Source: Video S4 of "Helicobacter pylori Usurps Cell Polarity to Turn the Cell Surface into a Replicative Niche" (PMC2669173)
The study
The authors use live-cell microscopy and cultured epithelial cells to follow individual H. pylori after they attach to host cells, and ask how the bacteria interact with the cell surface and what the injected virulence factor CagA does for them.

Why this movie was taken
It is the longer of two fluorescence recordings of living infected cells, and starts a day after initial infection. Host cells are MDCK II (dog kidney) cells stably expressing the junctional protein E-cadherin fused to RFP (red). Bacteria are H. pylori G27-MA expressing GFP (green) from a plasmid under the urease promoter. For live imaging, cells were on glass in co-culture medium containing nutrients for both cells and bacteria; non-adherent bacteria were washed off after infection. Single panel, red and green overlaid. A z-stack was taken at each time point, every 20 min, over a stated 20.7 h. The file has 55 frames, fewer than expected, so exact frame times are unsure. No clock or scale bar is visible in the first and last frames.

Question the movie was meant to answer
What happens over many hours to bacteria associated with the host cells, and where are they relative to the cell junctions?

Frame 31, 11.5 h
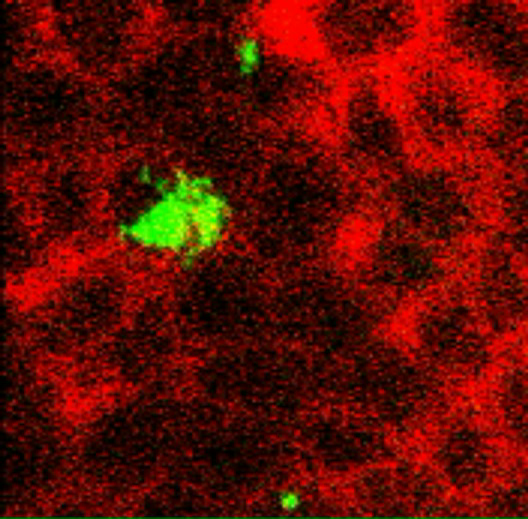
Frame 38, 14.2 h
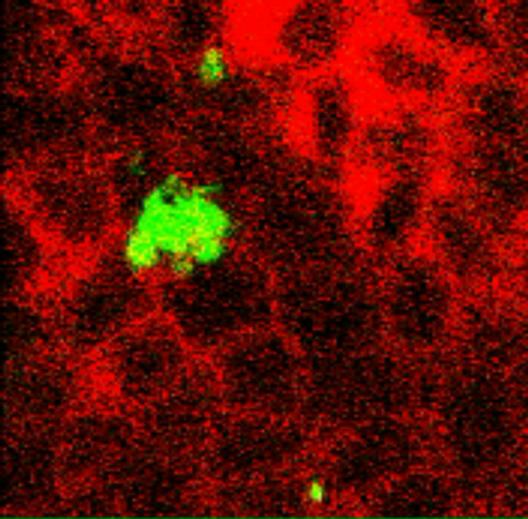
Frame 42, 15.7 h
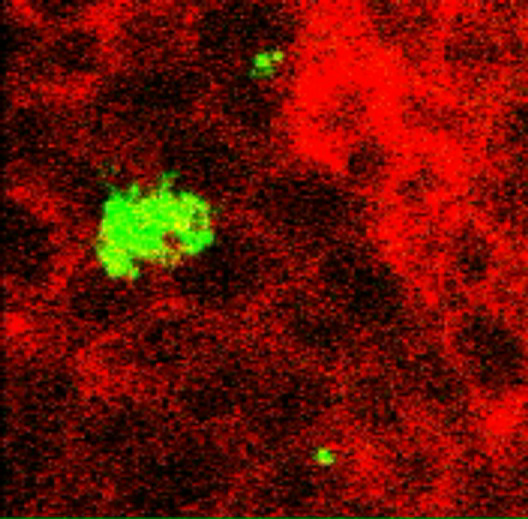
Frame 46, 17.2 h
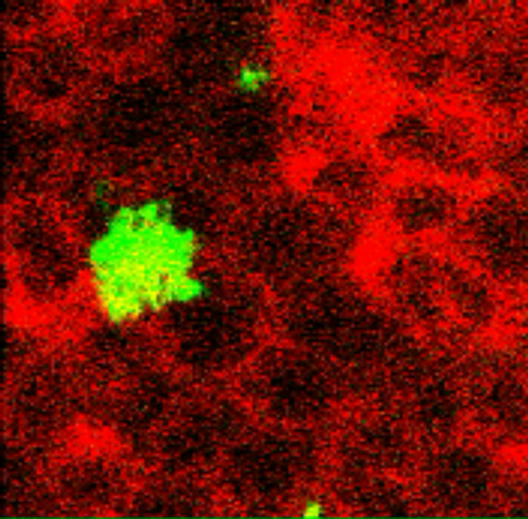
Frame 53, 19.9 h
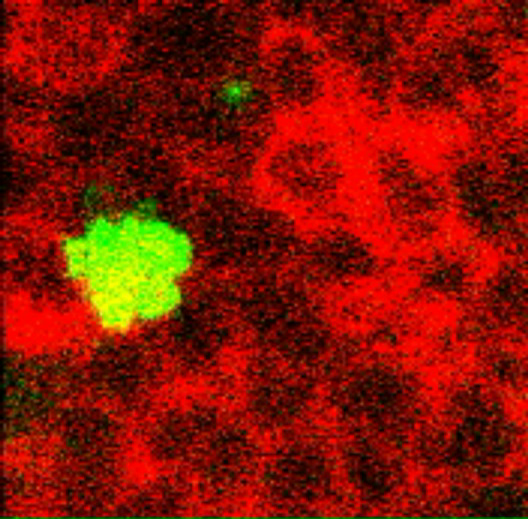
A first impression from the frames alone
The E-cadherin-RFP signal overlapping the bacteria changes sides before covering most of the colony. Seen: overlap is absent or slight in the early chain. At about 10.3-12.7 h it is more evident on the side facing away from the nearby diagonal E-cadherin band, while the dense side near that band is almost purely GFP. From about 13.4 h it becomes clear at the corner nearest the band, and by 19.9-20.7 h it covers most of the colony although parts of the adjoining sheet stay dim. The small groups also show overlap in some late frames. Inference: a shifting pattern is hard to produce by GFP bleed-through alone, and the general rise in RFP explains only part of it. Candidates are junctional membrane passing under the colony, host membrane wrapping or rising around bacteria, or redistributed E-cadherin. Other work links H. pylori and CagA to altered E-cadherin localization, but nothing here identifies that mechanism. Saturated display and unknown projection method limit confidence.

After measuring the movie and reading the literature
Yellow in bacterial colony mostly reflects cells beneath
In the one Helicobacter colony filmed, the yellow patches that seem to change sides are mostly the uneven, brightening red cell layer showing in the overlay, plus a small red signal that follows the green bacteria from the start and may be leakage between colours.

What could not be tested comes first: the file has no raw channels, side views, unlabelled host cells or neutral membrane marker, so the cause of the red in this one colony (1 movie, 55 frames) is inferred.

The first reader saw yellow move from one side of a growing H. pylori microcolony to the other and then cover it. The sequence is in the pixels. Red on the band-facing side, relative to the far side, goes from -17.9 grey levels (frames 28-34) to +8.4 (35-47) and +44.5 (48-55). The same outline placed elsewhere gives differences of similar size (SD 30-35). The red channel shows why: the epithelial pattern continues under the colony, with a dark rounded area, probably a cell interior, beneath the densest bacteria in frames 28-38 and brighter material beside it. One measurement does not fit neatly: in 28-34 the surrounding ring is brighter on the opposite side from the colony interior.

The final covering is largely a whole-field rise. Colony red follows the frame median (r = 0.96), even the darkest areas brighten, and the colony's red level is near the 60th percentile of other positions.

A residue remains. In frames 35-55 red steps up by 13.5 levels at the colony edge, above all 101 overlapping control positions and positive in 21 of 21 frames, though individually beyond the frame's 95th percentile in only 3. The late average also peaks at the colony centre. A finer test, added on review, shows red following green at zero shift better than at 48 of 48 other shifts in all 5 time windows, from frames 1-14 on, with slope 5-9%. That is about the size of the step and suggests crosstalk or colour coding. Against this, some points under nearly saturated GFP are as dark as neighbouring cell interiors, and the step is uneven around the edge. Membrane wrapped around bacteria could also give the fine-scale match.

The small groups disagree: the top one has no late excess (0 of 28 measurements beyond the null 95th percentile), the bottom one a mild one (2 of 12). Video S3 has no microcolony.

The paper prints this colony in Figure 1E without measuring overlap. The same group later found no surface-exposed E-cadherin at microcolonies on polarized MDCK cells, which does not cover protein beneath the membrane.

Verdict: a real display pattern, best explained by a patchy, moving, brightening sheet. The small green-locked red signal is seen; its cause is untested.

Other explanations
1. GFP bleed-through or video colour coding. As main cause of the moving pattern: about 5%. As source of the small edge step: about 60%. For: fine red-green correlation at zero shift beats 48 of 48 shifts in 5 of 5 windows, with slope 0.050-0.087, and the test has the sensitivity to register an added 2% of green (r rises to 0.163). Against: darkest points under GFP near 250 have red of only 23-36 in several frames between 25 and 36, as dark as the darkest nearby interiors, which leaves little room for even a 5% additive signal; coarse red-green correlation inside the colony is mostly near zero or negative; the step is uneven by sector, from -5.6 to +35.8, though the cell pattern is superposed on it.
2. True local host material (E-cadherin redistribution, membrane around bacteria, junctions gathered below): about 10% as a contributor. For: edge step, central peak, and the bottom group's mean excess of +15.7; fine-scale correlation would also fit membrane wrapped around bacteria. Against: the fine-scale signal is already there in frames 1-14; whole-colony excess beyond the 95th percentile in only 1 of 21 late frames; top group has no excess (0 of 28 beyond it); later work from the same group found no surface-exposed E-cadherin at microcolonies.
3. Junctions passing under the colony: part of the main explanation, expected since bacteria adhere over junctions. Depth is not recoverable.
4. Pure noise: rejected; the pattern survives window averaging.

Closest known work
Nearest: PMC3093365 (opened). Same group, MDCK microcolonies. Transferrin receptor and biotinylated basolateral proteins appear apically at microcolonies, but apical staining of non-permeabilized cells found no E-cadherin there (their Figure S4B, read as text, not seen). Differs: fixed polarized Transwell cells and surface-exposed protein; here live cells on glass and total RFP. What is left as new: nothing established; only an unexplained small red step at 1 colony.
PMC5479554 (opened): EPEC microcolonies accumulate basolateral membrane proteins locally. Same kind of question; different bacterium and marker proteins.
PMC2669173 (source, opened): same movie in Figure 1E, overlap not analysed.
PMC5526239 and PMC11241449 (search result only; not opened): HtrA cleavage or shedding of E-cadherin, concerning loss rather than local gain.

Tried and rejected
Ring comparison alone was ambiguous; random masks and fixed-offset trajectories were used as nulls. The first offset run printed nothing; its unfinished fine-scale shift test was redone with injected positive controls and came out against my first statement that crosstalk is only a lesser possibility, so its share of the edge step was raised from 40% to 60% and the novel case lowered from 0.13 to 0.08. The first small-group measure of the bottom group included positions near the frame edge; the edge-safe repeat shows a mild mean excess there (+15.7, n = 12), against my reading. Bleed-through as the whole cause was rejected by the dark points under bright GFP. Per-frame edge-step z scores reach 2 only in frame 42.

